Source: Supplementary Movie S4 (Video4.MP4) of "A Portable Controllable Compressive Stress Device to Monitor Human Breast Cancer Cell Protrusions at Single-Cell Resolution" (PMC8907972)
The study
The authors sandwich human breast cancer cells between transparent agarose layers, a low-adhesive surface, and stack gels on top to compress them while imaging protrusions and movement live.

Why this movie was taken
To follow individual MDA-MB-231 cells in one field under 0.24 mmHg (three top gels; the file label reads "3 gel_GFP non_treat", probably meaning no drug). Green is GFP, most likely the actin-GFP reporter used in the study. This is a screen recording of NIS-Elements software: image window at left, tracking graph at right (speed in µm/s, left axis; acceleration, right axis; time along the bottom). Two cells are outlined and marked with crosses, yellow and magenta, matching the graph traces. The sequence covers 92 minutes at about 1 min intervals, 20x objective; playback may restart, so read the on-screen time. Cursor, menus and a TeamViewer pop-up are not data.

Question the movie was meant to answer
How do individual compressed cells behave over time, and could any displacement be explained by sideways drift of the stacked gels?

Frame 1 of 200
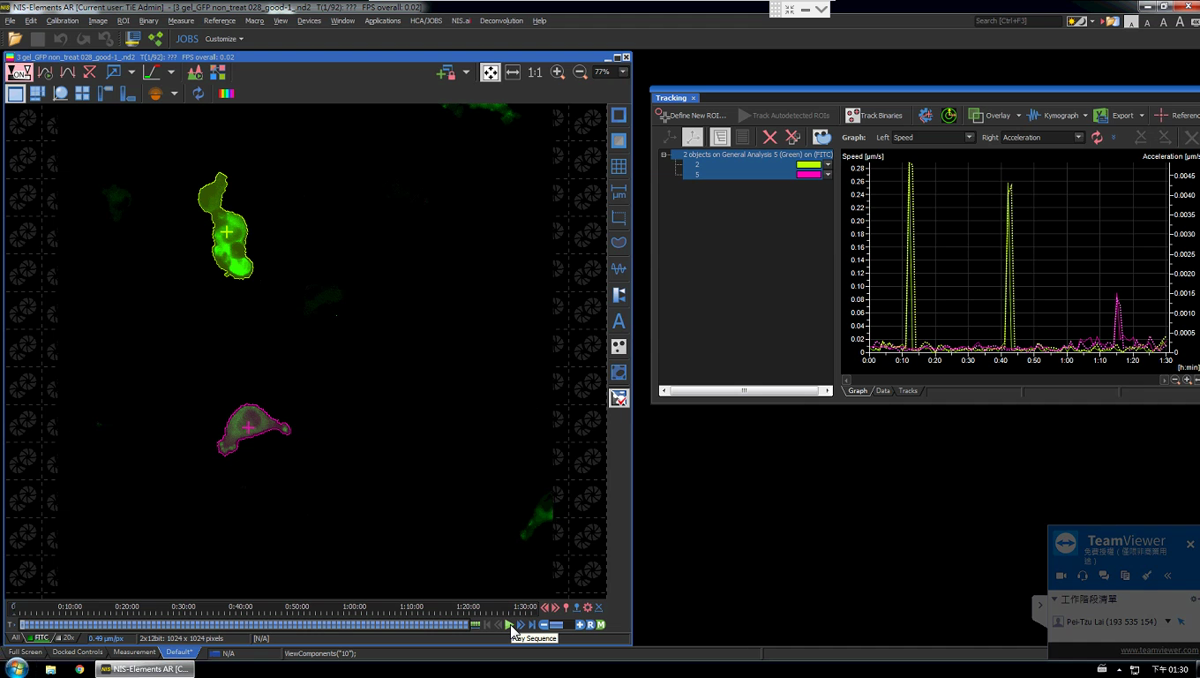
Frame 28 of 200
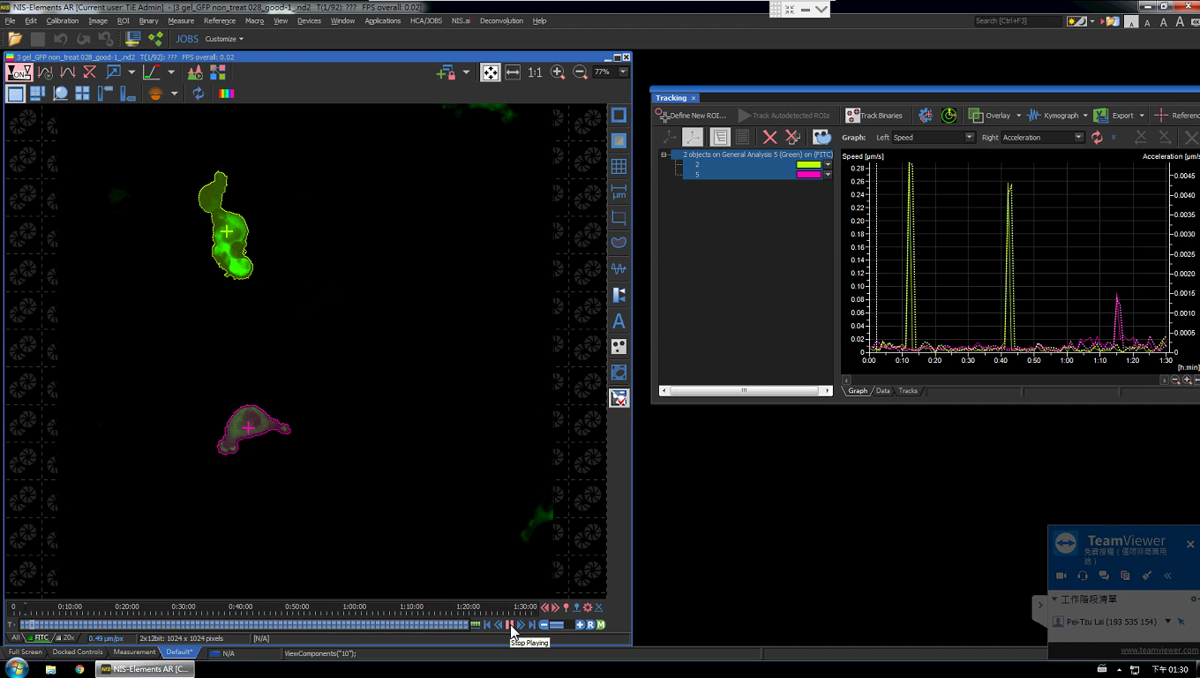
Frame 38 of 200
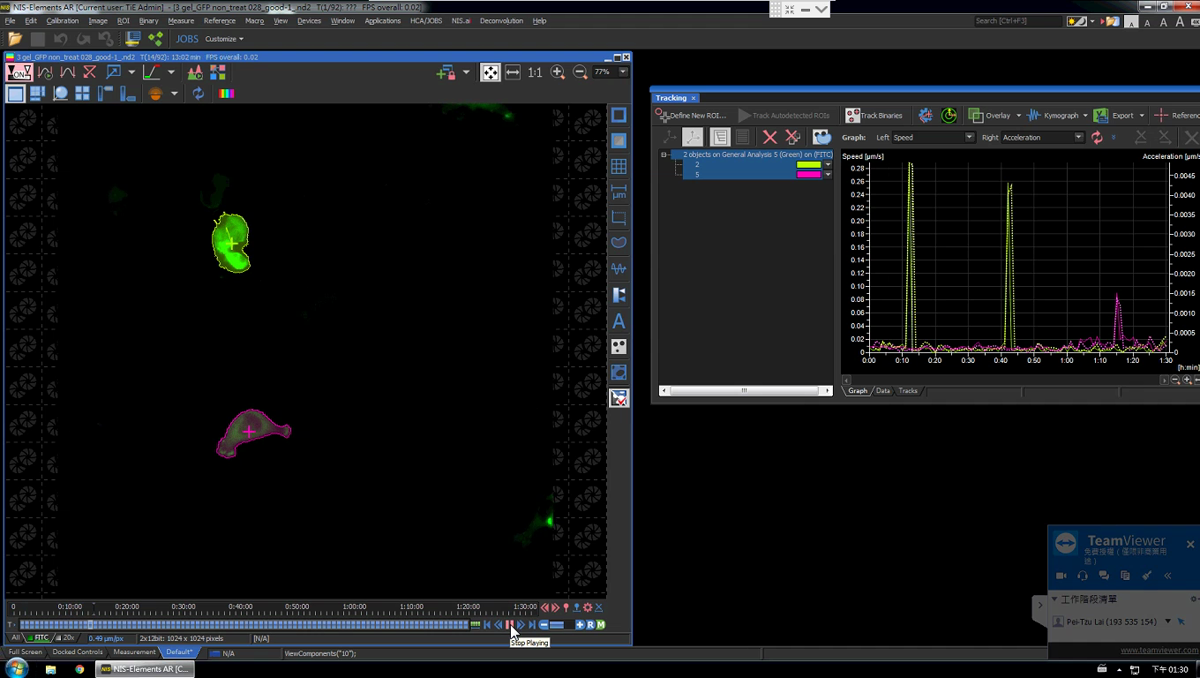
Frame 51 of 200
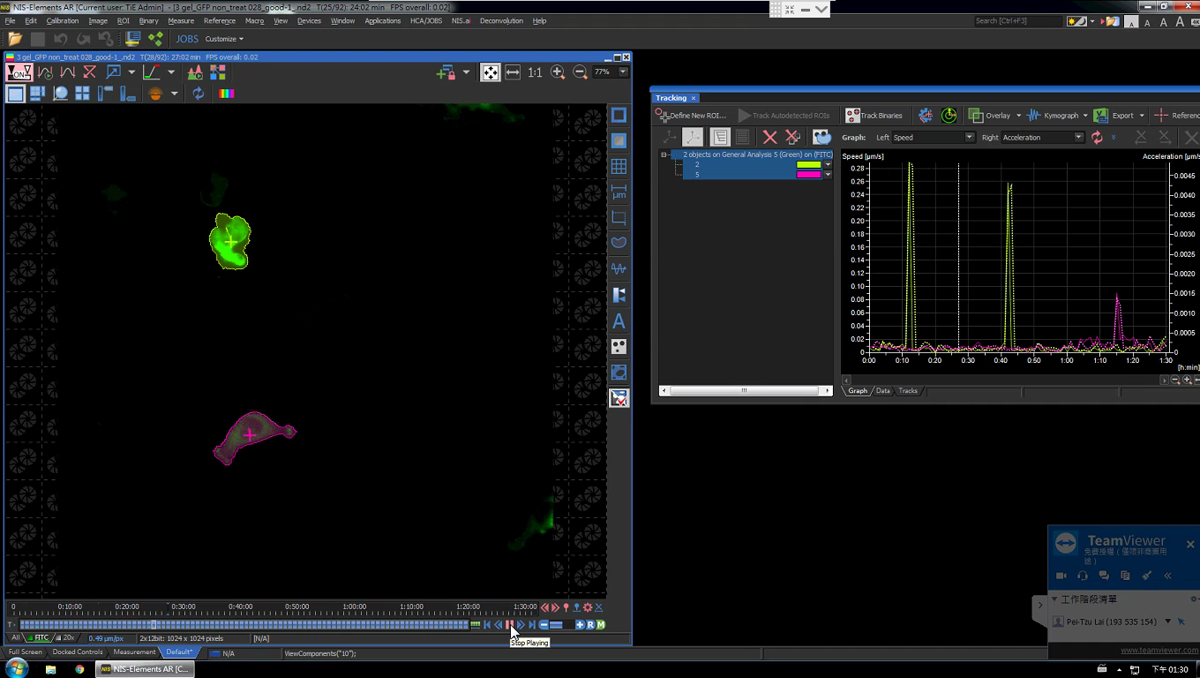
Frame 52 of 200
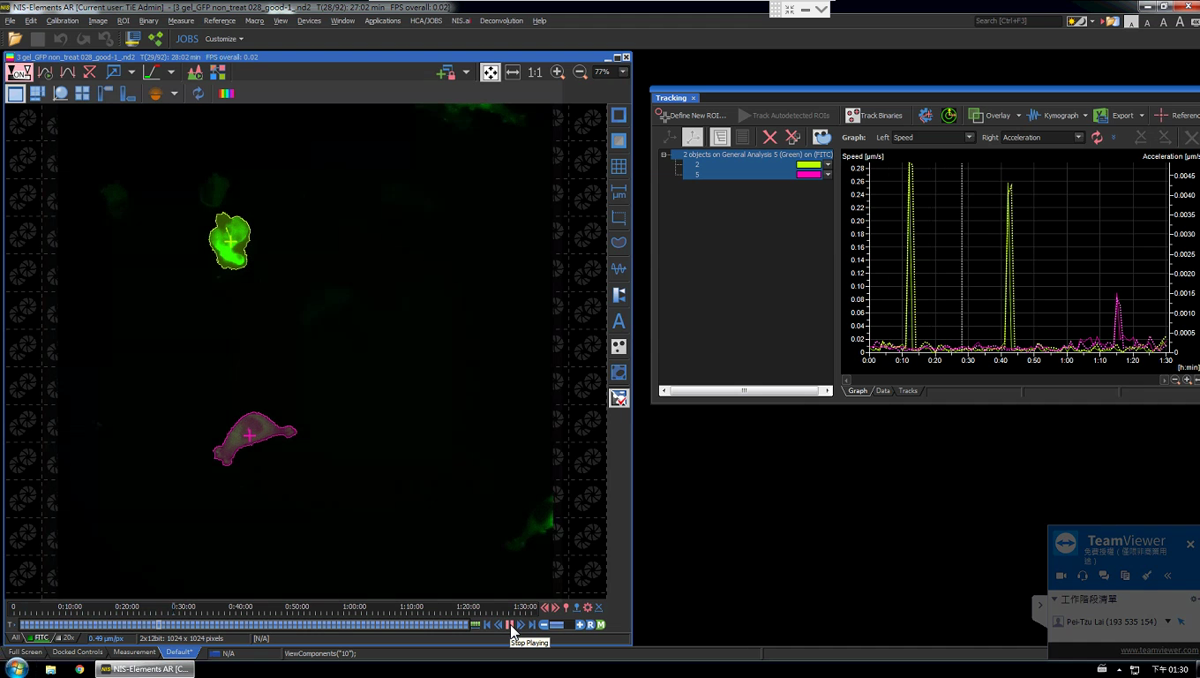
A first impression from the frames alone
A two-ended cell slides sideways, across its long axis, for about an hour while both ends keep extending. Seen: the body and nucleus move roughly 17 µm away from the bright cell, across the axis joining the two feet, while both processes lengthen. For about the first 14 min the tips hold and the arched body flattens toward the line between them. Later the feet also appear to shift partly the same way. Known: mesenchymal cells usually travel along the axis of a dominant protrusion. Inference: tension between two anchored feet explains the early flattening. The later slide needs slipping feet, lateral protrusion along one flank, or local slip of a gel holding this cell. The background does not describe this mode.

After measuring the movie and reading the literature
Squeezed two-footed cell moves sideways before choosing sides
One cancer cell squeezed between gels stretched between two opposite feet for about an hour while creeping about 17 µm sideways, then pulled in one foot and moved toward the other; why it crept sideways was not tested.

The decisive tests of cause cannot be run: this field has no beads in the gels and no adhesion, myosin or force signal, and there is one such cell (1 of 1) with no independent repeat.

What is seen is solid. A compressed MDA-MB-231 cell with a foot at each end moves across its foot-to-foot axis. Its centroid goes 17.5 µm across by 61 min and stays within about 3 µm along it. Video 1 is the same cell without the tracking outline; there the centroid moves 16 µm across and the feet spread from 66 to 89 µm apart. The outline did not create the slide.

The first reader's two stages need trimming. The feet hold for roughly 8 min, and the arch lowers by about 2 µm by 14 min. Both feet later shift the same way, ending 12-13 µm across. They do not move as a rigid whole: the right foot lags far behind the body until about 43 min, then catches up.

After about 67 min the right process retracts and the cell is drawn some 20 µm left. Two competing end protrusions explain this most simply: pulls along the axis nearly cancel and, because the processes meet at 133-146 degrees, a sideways part remains. Movement follows the bisector in 3 of 4 windows and misses by 35 degrees in the fourth. The front flank has no bright actin rim, but the feet used as control are themselves dim late on, so a thin side lamellipodium could be missed. The rear rim is bright only early, which gives no support for lasting rear contraction.

Uniform gel drift fails: a speck 130 µm away is still, and two cells move slightly the other way. Local gel slip is not excluded. Two of five other cells move down by a similar amount (13 and 17 px against 15), though with different timing and both cut by the image edge.

The source already plots this path in Supplementary Figure S3 and shows the cell in Figure 5B. The text read does not relate direction to cell axis. The nearest paper opened is a model of a cell with two opposing fronts that is almost motionless; competing fronts that stretch and then resolve are known in neutrophils and branched cells. What is left as new is slow broadside creep during the stalemate, in one cell. It is an example of a known kind, worth a count in existing data, not a discovery.

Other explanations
(1) Uniform stage/gel drift: <3%. Speck ~130 µm away shifts 0 px (may be fixed optical dirt); upper-left cell moves up 4 px by 60 min, yellow cell net up 3 px, while the magenta positive control moves down 15 px. (2) Local slip or shear of one gel: ~15%, NOT excluded. Against my reading: summed correlation shifts to 60 min are top-right +13 px and bottom-right +17 px down, close to magenta's +15, and the mid cell is +3 px from 28 to 60 min while magenta is +8. So 2 of 5 other cells move down by a like amount. Timings differ (bottom-right 14 of 17 px in the first 28 min, top-right 8 of 13 in the last 17 min; magenta steady), bottom-right also moves left, and both are cut by the image edge so shape change counts as shift. (3) Thin lamellipodium along the concave flank (keratocyte-like crawling): ~12%; no rim seen, low power late. (4) Soma sagging between fixed feet: fits at most the first ~8-14 min for both feet, and the right foot's lag to ~43 min keeps a part of it; not the whole slide, as both feet end 12-13 µm across. Remainder unknown.

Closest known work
Nearest: PMC10265991 (opened, passages): a two-arc model cell elongated by two opposing leading edges; says adhered cells with competing lamellipodia are often elongated and non-motile. Same: shape and little net motion along the axis. Left over here: slow broadside motion in one cell. PMC10150694 (opened, passages): neutrophil competing fronts stretch, then one retracts late; same sequence, different cell and channels. PMC12757058 (opened, passages): competing arms, tip forces and stick-slip in branched HUVECs/macrophages on networks. PMC10203436 (opened, passages): two-arc phase, no sideways motion in the passages seen. PMC5039689, PMC9563996 (abstracts only): fan-shaped keratocyte-like cells, which by established knowledge move across their long axis with a broad front. PMC8907972: source, already plots the path.

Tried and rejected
Overlay artefact: rejected, same shift in unoutlined Video 1. Replay and Video 1 as repeats: rejected, same cell. Uniform drift: rejected; local slip not rejected. First nucleus tracker failed by frame 21; the second is noisy. Mid-cell shifts before 28 min are unusable (correlation 0.52 and 0.44). The first drift script stopped on an error before its correlations and was replaced. Mean intensity falls about a third in Video 1, bleaching or focus. Ten literature searches did not find a sideways two-footed case; that is weak evidence of absence.

